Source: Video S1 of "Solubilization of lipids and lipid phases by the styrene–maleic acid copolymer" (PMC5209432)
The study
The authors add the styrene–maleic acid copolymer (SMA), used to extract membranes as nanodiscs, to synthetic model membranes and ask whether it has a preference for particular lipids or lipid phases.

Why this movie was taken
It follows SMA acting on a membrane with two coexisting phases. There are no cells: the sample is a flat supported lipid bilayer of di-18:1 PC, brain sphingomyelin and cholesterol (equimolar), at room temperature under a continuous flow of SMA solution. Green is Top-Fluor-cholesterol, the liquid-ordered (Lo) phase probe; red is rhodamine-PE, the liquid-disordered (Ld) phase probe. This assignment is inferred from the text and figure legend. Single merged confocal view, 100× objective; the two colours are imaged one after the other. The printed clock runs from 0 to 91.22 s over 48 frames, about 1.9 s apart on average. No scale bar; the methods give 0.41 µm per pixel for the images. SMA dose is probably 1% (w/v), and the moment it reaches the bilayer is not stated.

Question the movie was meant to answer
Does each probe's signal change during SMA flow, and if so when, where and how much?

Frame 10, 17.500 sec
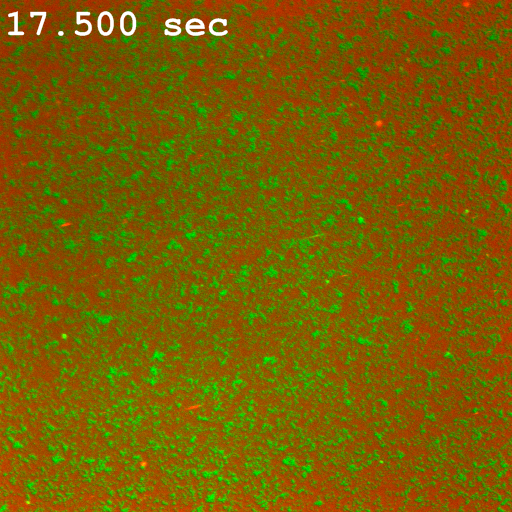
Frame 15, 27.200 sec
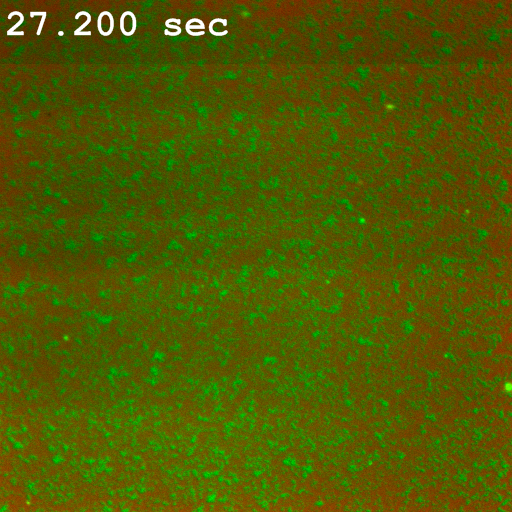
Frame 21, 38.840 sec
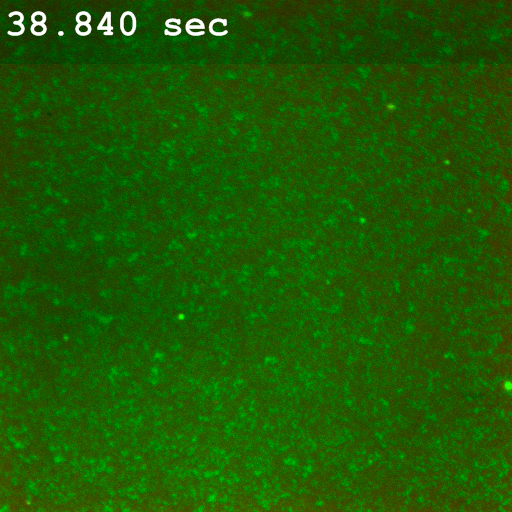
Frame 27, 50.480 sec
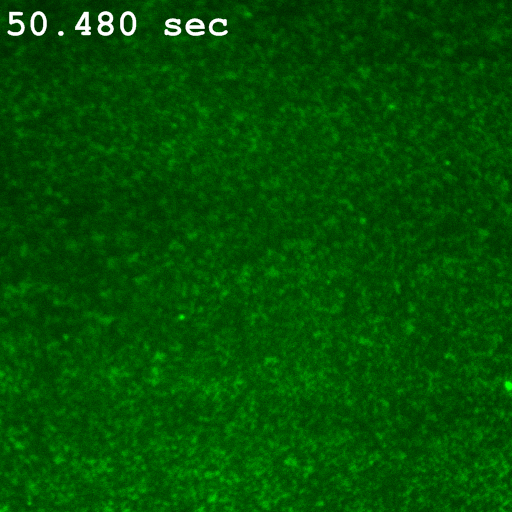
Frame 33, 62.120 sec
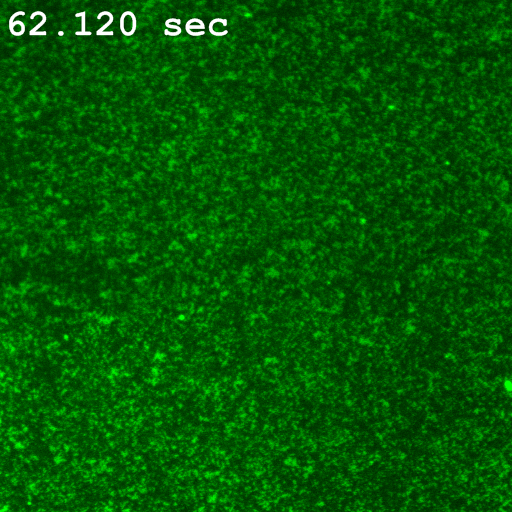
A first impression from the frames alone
A newly arrived particle already looks poor in rhodamine-PE, a possible internal control against bleaching. Seen: particles in the opening seconds carry both probes strongly. A particle that first appears at about 35 s and then stays put is dominated by Top-Fluor-cholesterol from its first frames. One landing at about 33 s still shows some rhodamine. Inference: freshly arrived lipid has had little or no exposure to the scanning light. If it arrives already depleted of rhodamine-PE, bleaching in this field cannot be the cause, and SMA upstream could have extracted the Ld probe first. Alternatives are particle-to-particle variation, falling red detection or display cut-off, or landing after the red scan of that frame. The numbers are tiny, so this is a lead. It matters because the movie has no polymer-free control.

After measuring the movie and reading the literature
Late red-poor particle is no bleaching control
The fleck that lands at 35 s really lacks the red dye, but two flecks lacking red were already there in the first 4 s, so it does not test bleaching; the better clues are one fleck that lost its red within seconds and two parked flecks whose red stayed level while the membrane around them went dark.

What cannot be tested comes first: there is no SMA-free movie, no raw channels and no stated SMA arrival, so cause stays open.

The sample is a flat two-phase membrane whose fluid phase (red) fades when the polymer SMA flows. The first reader asked whether a late fleck, landing already without red, shows extraction rather than bleaching.

The fleck is real. It lands at 34.96 s. Its red is 1.9 grey levels above what the membrane beneath predicts, with a blank-site spread of 2.3, against 134 in green; a red spot a fifth as bright as its green would have been seen at all 300 sites tested. Scan timing is excluded, because red and green of a fast fleck coincide to about a pixel. Frame 20 has no red channel at all. The 33 s fleck has no measurable red.

The inference is weaker. Two flecks lacked red by 3.9 s. Of ten earlier flecks six carried red, of three later ones none did, which is too few to show a trend (p about 0.12). SMA may already have been present early, since the membrane was losing red from the first frame. A mixed population is enough to explain the late fleck, and liposome heterogeneity is ordinary.

Other flecks say more. One drifting dual fleck, the only clearly dual one that could be followed through, had net red of at least 26-61 to frame 7, then 15, 9 and none by frame 10, with green kept (picture). At that moment 63 and 120 new red specks appear and the membrane's loss per frame triples. Two parked dual flecks, two of two, held level red from 23 to 41 s while the membrane next to them dimmed; no blank site of 1500 matched either.

Evidence against: the parked flecks were not stripped, so SMA does not strip every fleck. One of them first lost half its red in a single step. Bilayer texture alone gave persistent red excess at more than 50 selected sites. The drifting fleck's identity rests on one 72-pixel step. Dye in flecks may be unusually stable.

My judgement, by inference, is that extraction is the likely main cause (about 75%), with some bleaching. The paper reports bulk loss of the fluid phase after 5 min and does not discuss flecks. Single-vesicle solubilization is known for Triton. What is left as new is a thin single-fleck time course. A buffer-only movie with many tracked flecks would decide.

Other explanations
(a) SMA stripped G upstream before landing: about 30%. T makes it possible; 0 of 3 late flecks with red fits, but p is about 0.12 and red-poor flecks were there from the start.
(b) Display cut-off or failing red detection: excluded for G and F by the added-spot test and by A being visible in red in the same frames.
(c) Landing after the red scan: excluded. G stays red-poor in f21-22, and red and green peaks of T coincide within about 1 px at 24-45 px per frame.
(d) Green leakage making A red: excluded; E and G are brighter in green without red.
(e) Bleaching: may cause the slow early fall and part of the later one. It does not predict T's loss over about 4-6 s or level red in A and I, unless dye in flecks behaves differently.
(f) Membrane texture mimicking persistent red: a real risk. With an early baseline, more than 50 selected sites without a new green fleck show persistent red excess of 10-25 (list cut off). For A and I it is disfavoured by 0 of 1500 random sites each, though random sites are not matched to that selection, and the highest blank mean, 20.9, comes close to A's 22.1.
(g) T misidentified between f7 and f8 (72 px): possible. Seven green transients lie within 150 px in f8; the chosen one is by far the brightest (120 versus at most 44) and on the path; in f9 it is the only one.
(h) Focus drift: red and green pattern contrast fall together and green partly recovers at f31-33, so contrast was not used as a loss measure.

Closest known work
Nearest opened: PMC5209432, same system, bulk selective loss of the Ld probe. Left as new: a time course on single flecks, on very few of them.
PMC6733941 (opened, passages): real-time solubilization of single surface-held vesicles with photobleaching checks; differs in using Triton X-100 and a FRET pair, no phase-selective loss in the passages read.
PMC11002605 (opened, passages): raft microdomains in cell membranes resist SMA; biochemical fractions, no imaging of flecks.
PMC11021190 (opened, passages): single-particle profiling shows liposome heterogeneity increasing with complexity of the lipid mixture; no SMA; supports mixed flecks as ordinary.
PMC8775805 (opened, passages): detergents on supported bilayers by quartz crystal microbalance; it names time-lapse fluorescence as a future step.
No paper found that follows the Ld dye in single flecks under SMA (searches 17, 18, 21-24, 28, 29).

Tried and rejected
Automatic landing detection gave hundreds of false hits after f31. Raw red excess misled because many flecks sit on domains dark in red, so a pre-landing prediction was used. An automatic search for newly persistent red returned mostly bilayer texture without green, so it was not counted as support and A and I were tested against 1500 blank sites each. Bilayer contrast as an offset-free measure was rejected because of focus. The static red spot (217,402) has strong pre-existing texture. J (net red 20, 9, -5, -5 in f8-11) points the same way as T, but the f8 value is only about 2.4 blank SD. M, a static red spot, rises from about 26 to 99 and vanishes between f11 and f12; it has little green and is not a dual fleck. The tethered dual fleck was gone at f7 and (439,364) was seen once, so neither could be followed.

